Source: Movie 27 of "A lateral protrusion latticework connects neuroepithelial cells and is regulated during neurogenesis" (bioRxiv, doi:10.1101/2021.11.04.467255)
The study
The authors label a scattered subset of neuroepithelial cells in the chick embryonic spinal cord by electroporation, and film their apical endfeet (the cell ends at the neural tube lumen) to study membrane protrusions and the cytoskeleton behind them.

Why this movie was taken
It is part of a test of the actin regulator WAVE1. Cells mis-express ΔWAVE1-eGFP, a truncated human WAVE1 lacking C-terminal sequence needed to bind actin and the Arp2/3 complex, intended to compete with the normal protein. Movie 26 is the companion with full-length WAVE1-eGFP. Living explants of about stage HH17-18 are viewed en face, from the apical surface. pm-mKate2 labels the plasma membrane. The movie is one greyscale panel, presumably this membrane channel, though the frames do not say so. Unlabelled cells fill the dark areas between labelled ones. Frames are maximum projections of deconvolved stacks, 1 min apart, from 0 to 60 min. No scale bar is visible.

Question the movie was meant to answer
What do the outline and membrane protrusions of apical endfeet look like over an hour when truncated WAVE1 is expressed?

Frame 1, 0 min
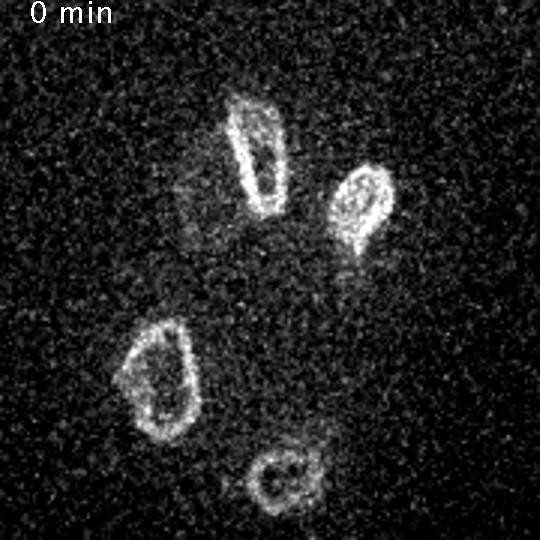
Each neuroepithelial cell of the embryonic spinal cord spans the wall of the neural tube and ends at the lumen in a small apical endfoot, held to its neighbours by a belt of adherens junctions and actomyosin. Known biology: WAVE1, within the WAVE regulatory complex downstream of Rac, activates Arp2/3 through its C-terminal region to nucleate branched actin, the kind of network that drives sheet-like lamellipodia. ΔWAVE1 lacks that output, so it should compete with endogenous WAVE; the test is whether endfeet can still extend membrane over or between neighbours.

Four bright endfeet are visible, isolated among unlabelled cells, so any protrusion would stand out against dark neighbours; a faint haze beside the wedge-shaped one may be a fifth, weakly labelled endfoot. Presumably pm-mKate2 marks their membrane, strongest at the rim, where lateral membranes seen end-on add up in projection. Their apical areas and shapes differ: one is a long wedge with hazy membrane over its wide end, one a large oval, one small and round, and one compact with much signal across its face. That compact endfoot tapers into a short point, the clearest candidate protrusion, though it could be a stretched junctional corner or part of the cell body below. The other outlines are mostly smooth, with no obvious broad sheet, but one time point cannot show whether protrusive activity is reduced.

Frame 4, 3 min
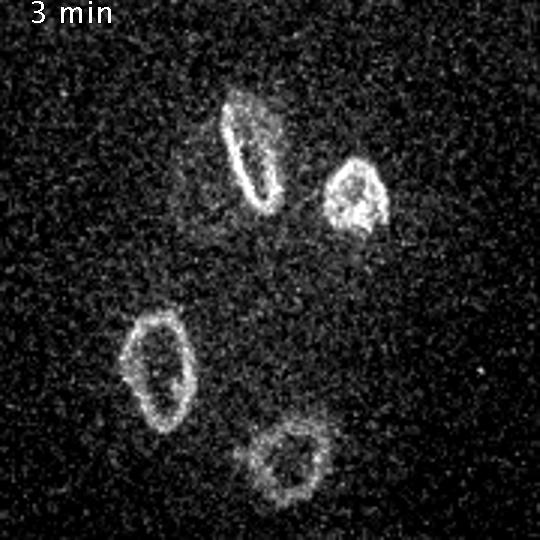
The endfeet are remodelling their edges within minutes, so truncated WAVE1 has not frozen the apical surface. The compact endfoot loses its point: the tip shortens and merges with the cell by 2 min, leaving a rounded end, and by 3 min that side is blunt with a small new corner at one edge. This speed suits either withdrawal of a small actin-supported protrusion or release of a junctional corner being pulled by a neighbour. It makes a fixed piece of underlying cell body less likely, though a change in focal depth could contribute.

The large oval endfoot narrows somewhat and its angular flank smooths, probably because junctional tension shifts as it and its unlabelled neighbours contract unevenly. The wedge also narrows, but one wall becomes diffuse, so tilt or depth may explain part of that. The small round endfoot's rim varies too much between minutes to call it expansion. No endfoot extends a clear broad sheet, but three minutes is too short to conclude that lamellipodia are suppressed.

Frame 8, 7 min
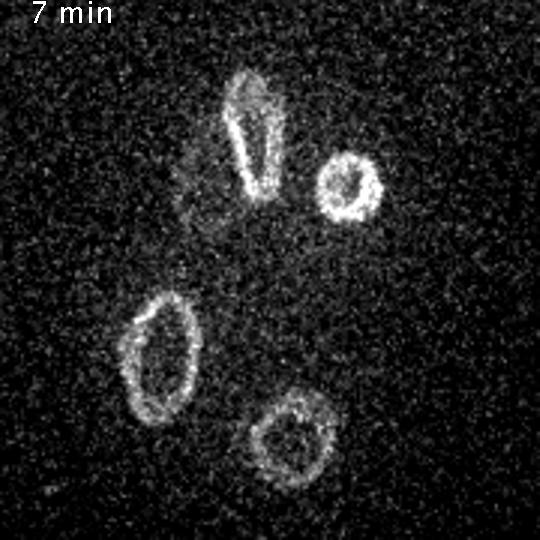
The compact endfoot relaxes into a near circle, as expected if tension around its junctional belt evens out. Its blunt, notched side persists until 5 min, rounds by 6 min, and by 7 min the membrane forms a ring around a darker, off-centre area. The signal over its face therefore was not fixed: apical membrane folds or small protrusions may have flattened or been internalised, though a shift in the imaged depth could also uncover the centre. The vanished point has not regrown.

The large oval endfoot pushes one flank into a blunt corner by 6 min, then largely loses it by 7 min. Pulling by unlabelled neighbours or a short-lived protrusion would both fit. The wedge shows a small bump on one wall only at 5 min. The hazy membrane at its wide end, present since the start, is outlined as a rounded cap at 5 and 7 min. It could be a thin extension lying beyond or below the junctional rim, or simply lateral membrane seen obliquely.

The faint outline beside the wedge persists, so a fifth, weakly labelled endfoot is likely. Edge activity continues, but still without a clear, sustained sheet outside the wedge's ambiguous cap.

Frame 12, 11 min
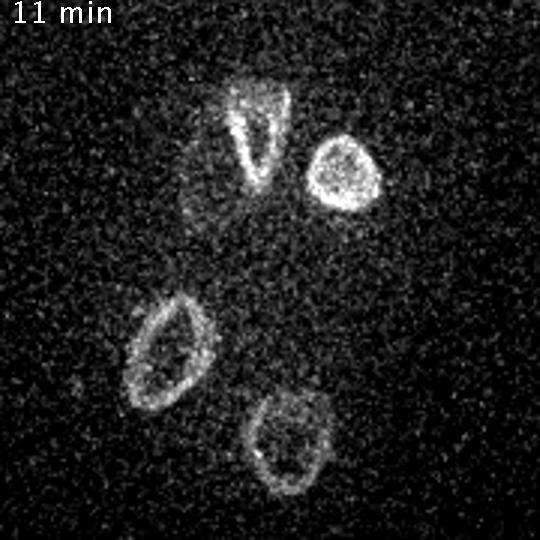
A labelled endfoot now makes the clearest protrusion so far: the small round one extends a short, tapered process toward the large oval at 8 min, which shrinks to a blunt shoulder by 9 min and is almost gone by 11 min. A bundled-actin spike, residual WAVE activity or a pulled junctional corner would all fit; companion endfeet with full-length WAVE1 also make narrow processes, so narrowness alone does not show lost branching.

The same endfoot is also widening. The area inside its rim grows by about a third between 9 and 11 min, to nearly twice its starting value, probably as its junctional belt loosens or neighbours pull it open.

The wedge's hazy wide end changes outline, with a small loop at one corner at 8 min and a broad, diffuse edge by 11 min, as the endfoot shortens and its narrow end sharpens.

The compact endfoot shows small membrane loops at 8 min, then becomes angular, with signal refilling its face by 11 min. The earlier clearing was therefore reversible, favouring changing apical folds or focal depth over lasting flattening. The oval briefly sharpens one end, then tilts and becomes diamond-like, probably under uneven junctional tension.

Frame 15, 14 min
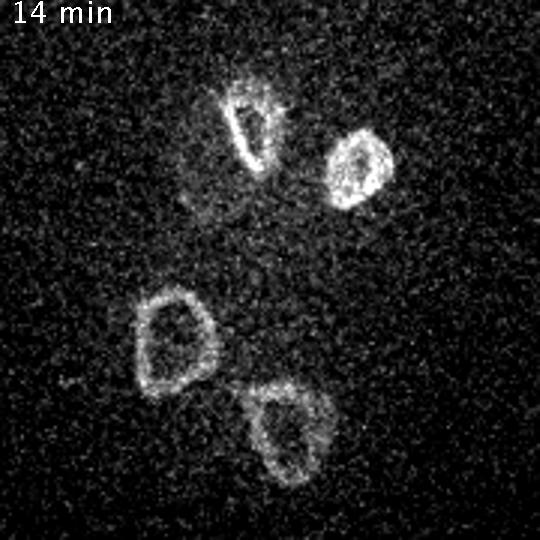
The small round endfoot sends out a second process from roughly the same side as at 8 min, suggesting a spot where membrane is repeatedly pushed out or pulled. Its rim draws into a corner at 12 min, extends a blunt finger toward the large oval at 13 min, and keeps only a shoulder with a faint trace by 14 min. Such fast extension and withdrawal favours an actin-driven protrusion over slow junctional rearrangement, though a tug from an unlabelled neighbour is not excluded.

The wedge's dim cap is clearest at 12 min, when it lies beyond a distinct membrane bar: it could be a thin sheet past the junctional rim, or tilted lateral membrane. By 13–14 min haze also lies along one wall, which fits tilt.

The oval narrows, then broadens into a straighter-sided polygon, as expected if junctional tension is redistributed. The compact endfoot's face partly clears again while its area hardly changes, so clearing does not need constriction.

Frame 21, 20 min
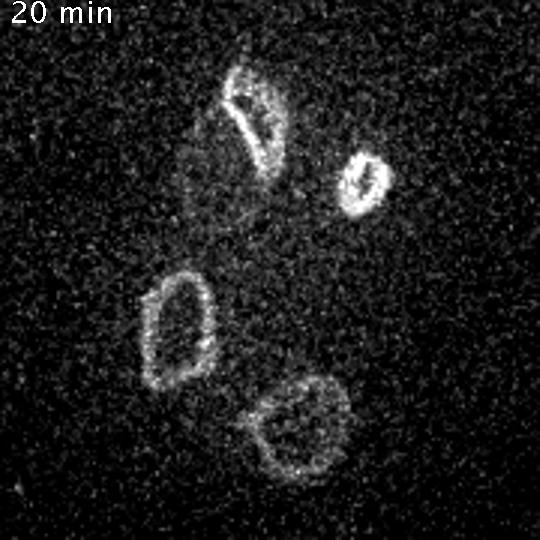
The compact endfoot is constricting its apical surface: it holds its size until about 16 min, shrinks most by 18 min, then stays a small, thick ring. Contraction of the junctional actomyosin belt would do this, crowding membrane into the rim. In this tissue, constriction can precede a new neuron's detachment from the lumen, but this one could still reverse.

The small round endfoot goes the other way. It extends a brief spike at 15 min from the corner opposite its earlier active spot, is pulled into a triangle at 16 min, then ends broad and rounded with a blunt point again toward the large oval. Protrusion is therefore recurrent but not confined to one spot. The oval widens to a corner at 16–17 min, then narrows, so endfeet contract and relax independently.

The wedge's cap and hazy wall persist together, favouring tilted membrane over a lamellipodium. The faint fifth outline reappears, supporting a real, weakly labelled endfoot.

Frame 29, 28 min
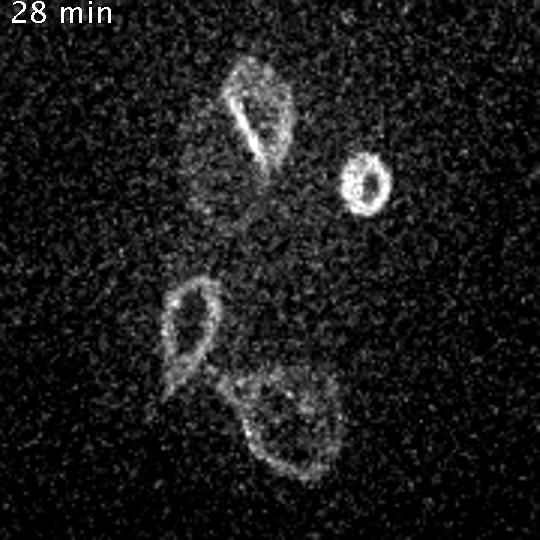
The large oval endfoot is now the most protrusive cell, and it loses apical area as it protrudes. One corner, on the side away from the compact endfoot, extends a thin process at 21 min, shortens to a stub by 23 min, forms a blunt point at 24–25 min, then extends a long strand with a small terminal knob at 27 min. By 28 min a tapered tail and faint trace remain. The strands reach past the cell's earlier edge, so they are not simply membrane left behind by shrinkage; filopodium-like extension is likely, though a neighbour could be pulling out a tether. Meanwhile the rim narrows into a lens, then a small teardrop, probably through junctional contraction.

The small round endfoot repeatedly redraws its corner facing the oval, ending with a broad-based, blunt extension at 28 min. Narrow protrusion therefore persists with ΔWAVE1, still without a clear, sustained sheet. The compact endfoot stays constricted but does not shrink further, while its face briefly refills at 24 min.

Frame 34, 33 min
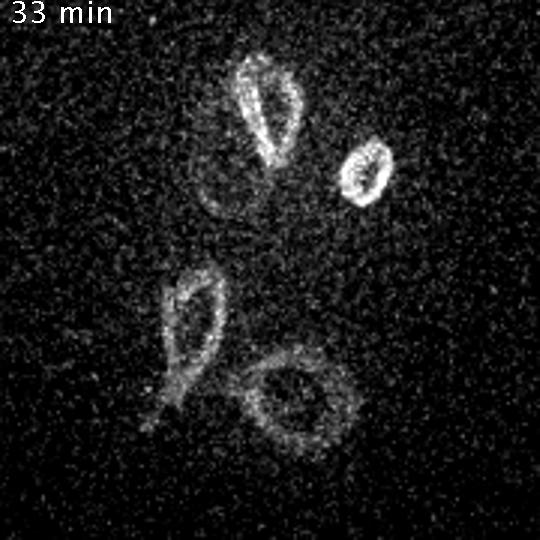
The large oval endfoot keeps a narrow process going from the same corner for the whole interval, so this site looks persistently active rather than sporadic. Its tail becomes a thin strand at 29 min, stays tapered through 31 min, shortens at 32 min as one flank caves inward, and re-extends by 33 min from a broader base with a small knob and a second short point beside it. Repeated regrowth favours bundled-actin protrusion, though a tether held by a neighbour could also keep the site fixed. The cell's area has stopped falling, so protrusion does not require continued constriction.

The small round endfoot, now one of the widest, withdraws its blunt extension to a faint spike by 30 min and is nearly circular at 32 min; only a dim nub faces the oval at 33 min.

The compact endfoot changes shape without shrinking further, so its constriction has paused. The fifth endfoot's outline is now clear against the wedge, whose wall doubles at 33 min, more like tilted membrane than a lamellipodium.

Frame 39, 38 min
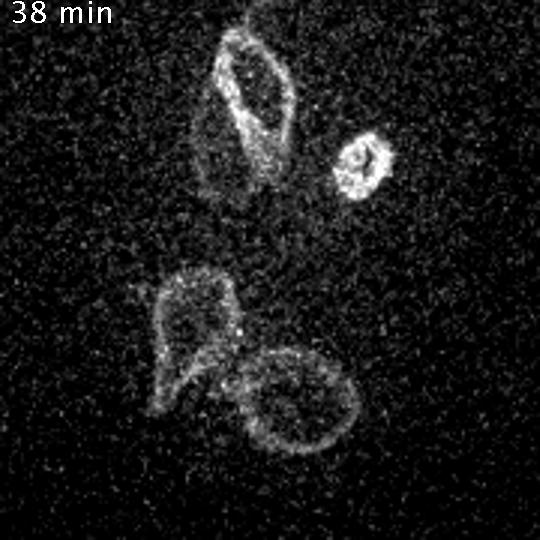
Two endfeet are opening their apical surfaces. The wedge, whose narrow rim had hardly changed for half an hour, begins the largest: the area inside its rim nearly doubles from 33 to 38 min and its whole outline grows by about two-fifths, so membrane merely redistributed by tilt is not enough. Loosening of its belt or pulling by neighbours could drive this.

The large oval endfoot also relaxes while its protrusive corner stays active, so the two behaviours can be separated. The teardrop rounds at 34–35 min, narrows briefly at 36 min, then is widest at 37–38 min. Its tail persists throughout: a broad stub at 35 min, a knobbed process at 36 min, a small remnant at 37 min, then a tapered tail again. The opposite flank bulges until it nearly meets the small round endfoot, which is now wide and otherwise smooth; hazy membrane between them at 38 min cannot be assigned to either.

The wedge's haze switches ends as it opens: its wide-end cap at 34 min gives way to a pointed tip by 36 min, while haze fans out past the narrow end. Changing tilt is a simple explanation for the haze, though a thin sub-apical sheet remains possible.

The compact endfoot stays constricted; an inner loop at 38 min may be an apical fold.

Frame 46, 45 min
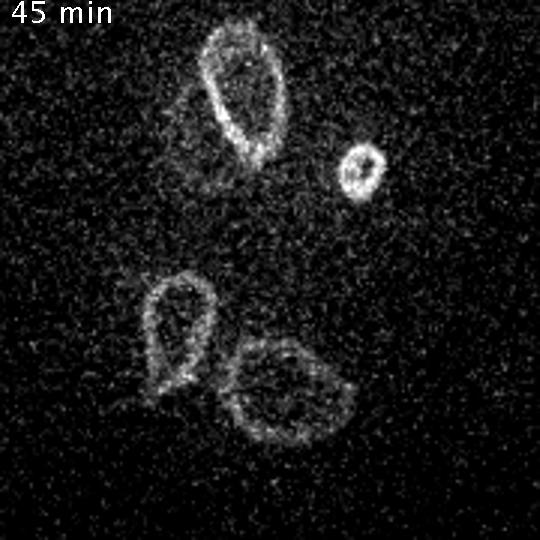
The wedge endfoot completes a large apical expansion. The area inside its rim rises by nearly half again between 38 and 45 min, and its narrow-end haze and double wall give way to a single smooth rim. Its outline stops growing by about 40 min, so the later opening may partly be tilted membrane coming into line, but the whole endfoot is wider and longer than in the first half hour. A loosened junctional belt or pull from neighbours would fit.

The compact endfoot goes the other way, resuming a modest constriction: it is smallest at 42 min, partly reopens by 44 min, and is small again at 45 min. Pulsed contraction of the actomyosin belt would do this; interphase chick neuroepithelial cells are known to fluctuate in apical area (PMC10570144). It also makes brief points, toward the wedge at 39 min and on the opposite side at 44 min.

The large oval's relaxation reverses: it narrows unevenly between 40 and 45 min, opening a gap from the small round endfoot. Its tail shortens by 40 min but survives as a stub or thin process, so this site has been active for over 20 minutes. The small round endfoot stretches, then becomes angular, with one corner pointing away from the oval, probably under junctional pull. Still no clear, sustained sheet appears.

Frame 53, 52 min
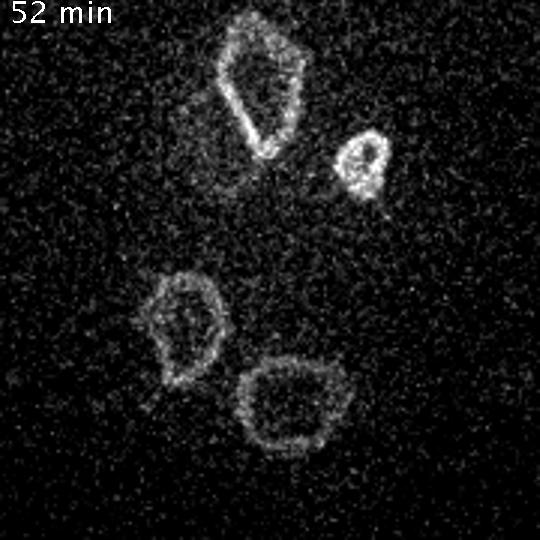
The large oval endfoot relaxes again, and its long-active corner quietens as it does. That corner draws into a sharp tail at 46 min and stays tapered at 47–48 min, while the flank facing away from the small round endfoot caves in, most deeply at 50 min. The hollow then fills, and by 52 min the endfoot is rounder, with only a blunt corner and faint specks beyond it. Flank and tail change together, so junctional pull probably shapes part of this tail, weakening a purely filopodial reading.

The compact endfoot partly reverses its second constriction. It throws out corners at 47 min, elongates by 50–51 min, and is modestly larger at 52 min, with signal over much of its face, perhaps folded apical membrane. It has not left the lumen, so its constriction does not yet look like committed detachment.

The small round endfoot makes a brief point at 46–47 min on the side away from the wedge, then rounds. The wedge becomes kite-shaped by 52 min, probably under uneven tension. No endfoot extends a sustained sheet.

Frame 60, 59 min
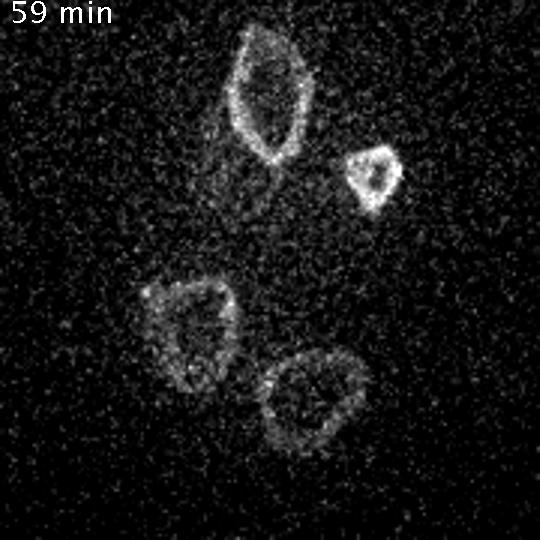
The large oval endfoot shifts its edge activity to another corner and makes the broadest protrusion of the hour. Its long-active corner briefly sharpens into a tail at 53–54 min while the adjoining flank is drawn in. At 55 min the opposite end of that flank, nearer the wedge, throws out a triangular lobe reaching roughly half the endfoot's length and ending in a small membrane loop. By 56 min it has shortened to a ragged, hazy corner, which remains through 58 min and carries a small bright tip at 59 min as the old corner rounds off. A protrusive site can therefore be replaced. The lobe is dim between its edges, so it could be a brief sheet, but a neighbour's pull on a junctional corner or tilted membrane would also fit.

The compact endfoot swaps corners but stays about the same size, so it is still constricted and at the lumen. The wedge narrows into a spindle, and the small round endfoot draws out a blunt corner at 54 min, then becomes a slanted oval, probably under uneven junctional tension.

Over nearly an hour, endfeet expressing ΔWAVE1 kept remodelling and made mostly narrow processes; the one sheet-like lobe was withdrawn within a minute or two. That is compatible with impaired branched actin, but does not show it.

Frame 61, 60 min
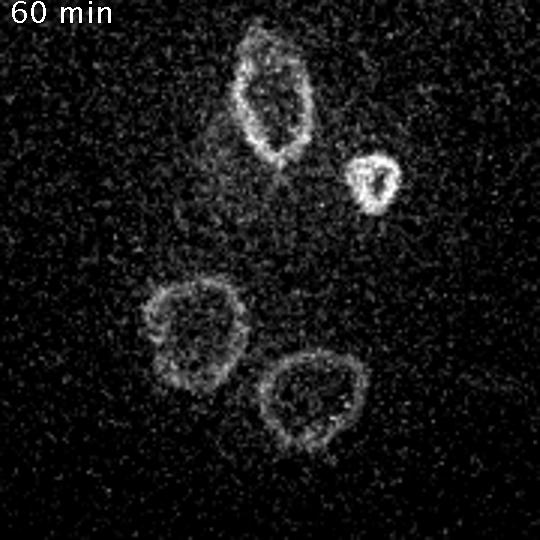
The large oval endfoot withdraws its newest point within a minute. The bright-tipped corner near the wedge is gone at 60 min, and the endfoot is wider and rounder, so this protrusion did not become a stable process. A small infolded loop remains on the flank facing away from the small round endfoot. Loss of actin support or release of a pulled junctional corner would both fit, and the rounding suggests that tension around its rim is evening out.

The small round endfoot also becomes less slanted, and the compact endfoot softens its corners but stays small, still constricted and at the lumen. The wedge shows a tiny nub at its pointed end, too slight to call a protrusion, and its other end is hazy again, as with earlier tilt.

The hour therefore ends with ΔWAVE1 endfeet still remodelling, with smooth outlines and protrusions that were mostly narrow and brief. In the companion full-length WAVE1 movie, endfeet keep pointed corners and several processes, one longer than an endfoot is wide and lasting over 20 minutes. The contrast fits reduced protrusion with ΔWAVE1, but it compares one small group of cells with another.

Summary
Each neuroepithelial cell ends at the neural tube lumen in an apical endfoot, held to neighbours by a junctional actomyosin belt. Belt tension and neighbours' pulling probably set its area and shape, while local actin assembly can push out membrane. WAVE1 normally activates Arp2/3 to build branched, sheet-forming actin; ΔWAVE1 should compete with it.

Endfeet remodelled throughout, largely independently. The compact endfoot lost its point by 2 min, constricted mainly at 16–19 min, dipped modestly again at 42 min, then partly re-expanded around 50–52 min, never leaving the lumen. The small round endfoot made brief processes at 8, 13 and 15 min while its apical area roughly tripled by 35 min. The wedge opened at 33–45 min, its outline growing by more than half. The large oval halved its area by 28 min, becoming a teardrop while one corner extended thin strands. That corner stayed active until about 48 min and sharpened again at 53–54 min; at 55 min another corner threw out a brief, broad lobe. By 60 min the oval was wide and round.

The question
The movie answers the descriptive question partly. Endfeet expressing ΔWAVE1 have mostly smooth, rounded or angular outlines that change within minutes. Their protrusions are mainly narrow, short-lived points or strands, clearest at 8 and 13 min in the small round endfoot and at 21–36 min in the large oval. No clear, sustained sheet appears. The oval's lobe at 55 min is a possible brief sheet, and the wedge's hazy membrane, present for most of the first 34 min, could hide a thin one below the junctions.

The companion full-length WAVE1 movie differs: its endfeet keep pointed corners and several processes at once, one longer than an endfoot's width and lasting over 20 minutes. Narrow processes occur in both, so the contrast is in their number, length and persistence, not in narrowness. This fits reduced protrusion with ΔWAVE1 but does not prove it: each movie shows a few cells, the full-length cells lie in a cluster, ΔWAVE1 levels are not visible, and pulled junctional corners can mimic protrusions.

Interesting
1. The compact endfoot constricts and partly reopens, while the wedge and small round endfoot expand. Interphase and mitotic chick neuroepithelial cells both change apical area (PMC10570144), and constriction also precedes neuronal detachment (PMC5945229). I am fairly sure of the area changes, unsure of the cause. Image myosin, nuclei and a junction marker, inhibit ROCK, and follow the cells' fates with a neuronal reporter.

2. One corner of the large oval makes narrow processes for over 20 minutes, sometimes as its flank caves in. It may be a bundled-actin site, or a junction vertex where neighbours pull. I am confident that the site persists, but not which explanation holds. Label F-actin and ZO-1 together, inhibit formins or Arp2/3, and laser-cut adjoining junctions.

3. Signal across the compact endfoot's face clears by 7 min, refills by 11 min, and varies again later. Apical folds might store membrane as area changes, or endocytosis might remove it. Confidence is low, because focal depth could contribute. Test with faster volumetric imaging and an endocytic marker.

